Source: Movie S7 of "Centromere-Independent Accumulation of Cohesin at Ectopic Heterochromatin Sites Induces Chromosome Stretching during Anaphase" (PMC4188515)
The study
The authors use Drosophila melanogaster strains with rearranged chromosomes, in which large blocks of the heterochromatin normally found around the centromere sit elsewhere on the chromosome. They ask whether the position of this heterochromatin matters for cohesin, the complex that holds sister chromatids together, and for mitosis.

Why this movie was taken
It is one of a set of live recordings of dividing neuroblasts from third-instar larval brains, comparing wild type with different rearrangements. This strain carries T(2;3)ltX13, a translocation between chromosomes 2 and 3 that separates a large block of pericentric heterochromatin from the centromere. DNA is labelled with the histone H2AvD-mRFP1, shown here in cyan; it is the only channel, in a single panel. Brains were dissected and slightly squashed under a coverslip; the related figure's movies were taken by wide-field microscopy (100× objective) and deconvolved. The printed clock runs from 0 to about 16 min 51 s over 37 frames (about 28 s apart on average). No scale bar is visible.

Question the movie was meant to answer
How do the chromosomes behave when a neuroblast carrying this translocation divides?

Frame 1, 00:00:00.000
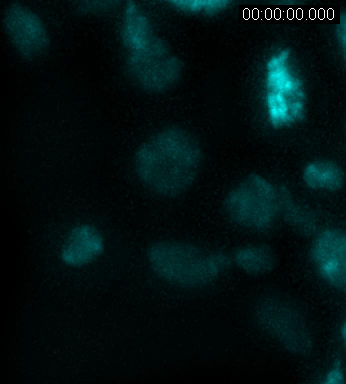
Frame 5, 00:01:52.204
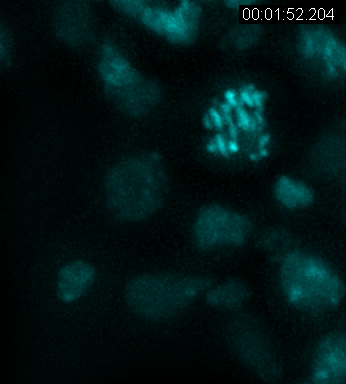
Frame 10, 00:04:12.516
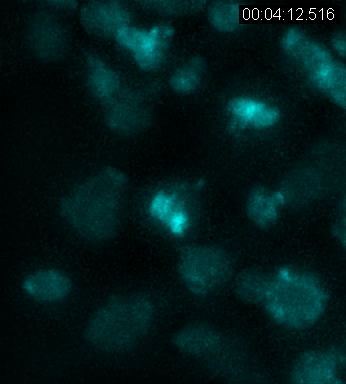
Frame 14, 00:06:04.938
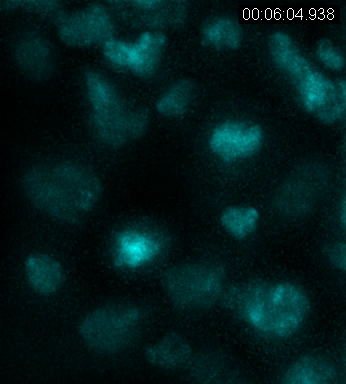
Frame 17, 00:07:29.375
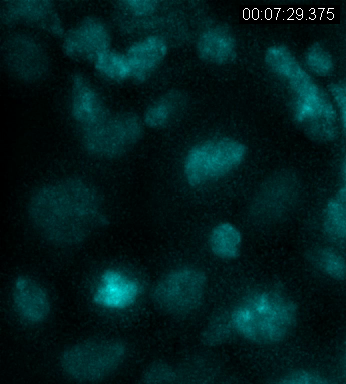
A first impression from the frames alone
One late arm has a thick base, thin middle and thicker tip, as if a dense distal block were pulled by stretched chromatin. Seen: central chromatin joins the sets at 2:20. One bright rod in the compact-daughter set points at the sister at 2:48. By 3:16 it continues as a thin strand with a thicker end. The strand fades before the tip, and through about 4:40 the tip stays almost as far from its set. Inference: the rest of the set leaves promptly, so the delay is local. A compact displaced heterochromatin block that released last would be expected at or near the tip, with more stretchable euchromatin between it and the centromere. Out-of-focus folding, ordinary entanglement or a long fused arm could look similar.

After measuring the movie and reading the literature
Late chromosome arm looks like a dumbbell
As one fly brain stem cell divides, a late chromosome arm shows a bright base, a faint thin part and a brighter end; it fits the stretching the authors already report, but a control with a long ordinary arm can look similar.

When a cell divides, sister chromosomes should part along their whole length almost together. In this strain a block of DNA normally found at the centromere sits far out on an arm, and the question is whether the late arm shows where it was held.

The key limits come first. This is one cell in one movie, with no marker for the centromere or the moved block and no depth. The control I could run went against a specific reading: traced the same way, the end-to-thin brightness ratio is 1.9-3.5 in this arm (5 frames) and 1.8-6.3 in In(3LR)264, a long arm with no moved block (6 arm-frames). The profile alone is not proof of stretch.

The observation itself holds. As the sets part at 2:20-2:48 both leave material behind. At 3:16 the lower arm runs from a bright base through a faint strand to a brighter end, at about 110, 14 and 47 above background; the end is about one pixel wider. The pattern is found in all five frames 8-12, though frames 10-12 lie near the glow of the set. Meanwhile the end stays 46 to 36 px from its own set as the sister set moves from 56 to 108 px away. It has already let go and is slowly drawn in.

Other movies, one division each: C(2)EN, with moved blocks, shows a far stronger gap (ratio above 30 in 5 of 5 frames); wild type shows no trailing arm.

The interpretation is half right. The paper reports stretching in this strain citing this movie, and by marking DNA in C(2)EN places the stretch between centromere and moved block. Not every ltX13 cell stretches: values run from about 0.5 to 2.0 (Fig. S9). In ltX13 the block is about 59% of the way out, with ordinary 2L beyond. The bright end is thus more simply the outer arm than "the dense block". Whether the thin part is euchromatin or the block itself is untested; in fly hybrids a satellite block itself stretches (PMC2760206), and regional stretch with recoil is known in yeast (PMC2938479).

I put stretch of the translocated arm at about 60%, and an ordinary long arm partly out of focus at about 30%. The finding is the source paper's main result seen in one cell; what is added is a brightness profile and the slow draw-in of one arm. Marking centromere and block in ltX13 anaphases, with z-stacks and In(3LR)264 alongside, would decide it.

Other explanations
1. Ordinary long arm seen partly out of focus, bent, or with normal uneven brightness, about 30%. For: In(3LR)264 gives the same ratio range without a displaced block; ltX13 is also the longest arm in the set at 1.52 (Fig. S6); the view is 2D and the tip dims. Against: the ltX13 thin part is traced at near-constant fitted width in frame 8; the inversion's dips at frames 8-10 lie mostly near the chromosome mass, and by eye its arm is continuous.

2. Entanglement or delay unrelated to the displaced block, about 8%. For: wild type has a minority of stretched fixed anaphases; In(3LR)264 has roughly 45% stretched or bridged, read by eye from Fig. S8B. Against: ltX13 has roughly 70% in that panel.

3. Fused/dicentric arm or acentric piece, about 2%. Against: both sisters trail, the tip stays with its set, and no bridge persists.

Sub-version of the main explanation, not separable here: the thin part is the block itself.

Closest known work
PMC4188515 (opened, the source; nearest): same strain, movie and explanation. Left as new: only a per-frame intensity profile and tip distances for one arm.

PMC2760206 (opened): in Drosophila hybrid embryos the 359-bp satellite block itself is stretched while distal euchromatic and rDNA probes stay compact, also when moved to the Y. Differs: hybrid embryos, and the block is what stretches.

PMC2938479 (opened): regional arm stretch and recoil from residual cohesion in yeast. Differs: organism, no displaced heterochromatin.

PMC5569077 (opened): trailing chromatids in fly neuroblasts, including C(2)EN. Differs: about cell elongation and myosin.

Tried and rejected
Specificity of the dumbbell ratio: came out against (ltX13 1.9-3.5, In(3LR)264 1.8-6.3). My earlier statement that the inversion arm becomes nearly even by frame 8 rested on one hand-drawn line (38 against 42) and is withdrawn; by frame 10 that same method gave 24 against 51. Bright end as the displaced block: rejected as stated, because the block is interior. Continuing tether to the sister: not supported. Hand-line dips for the inversion at frames 6 and 9 fell beside the chromosome mass and are not used; the main-movie frame 7 fit was unstable. Region-wise drift estimates disagreed. Endpoints of the traced paths were set by hand, and some paths run through the set before reaching the arm.

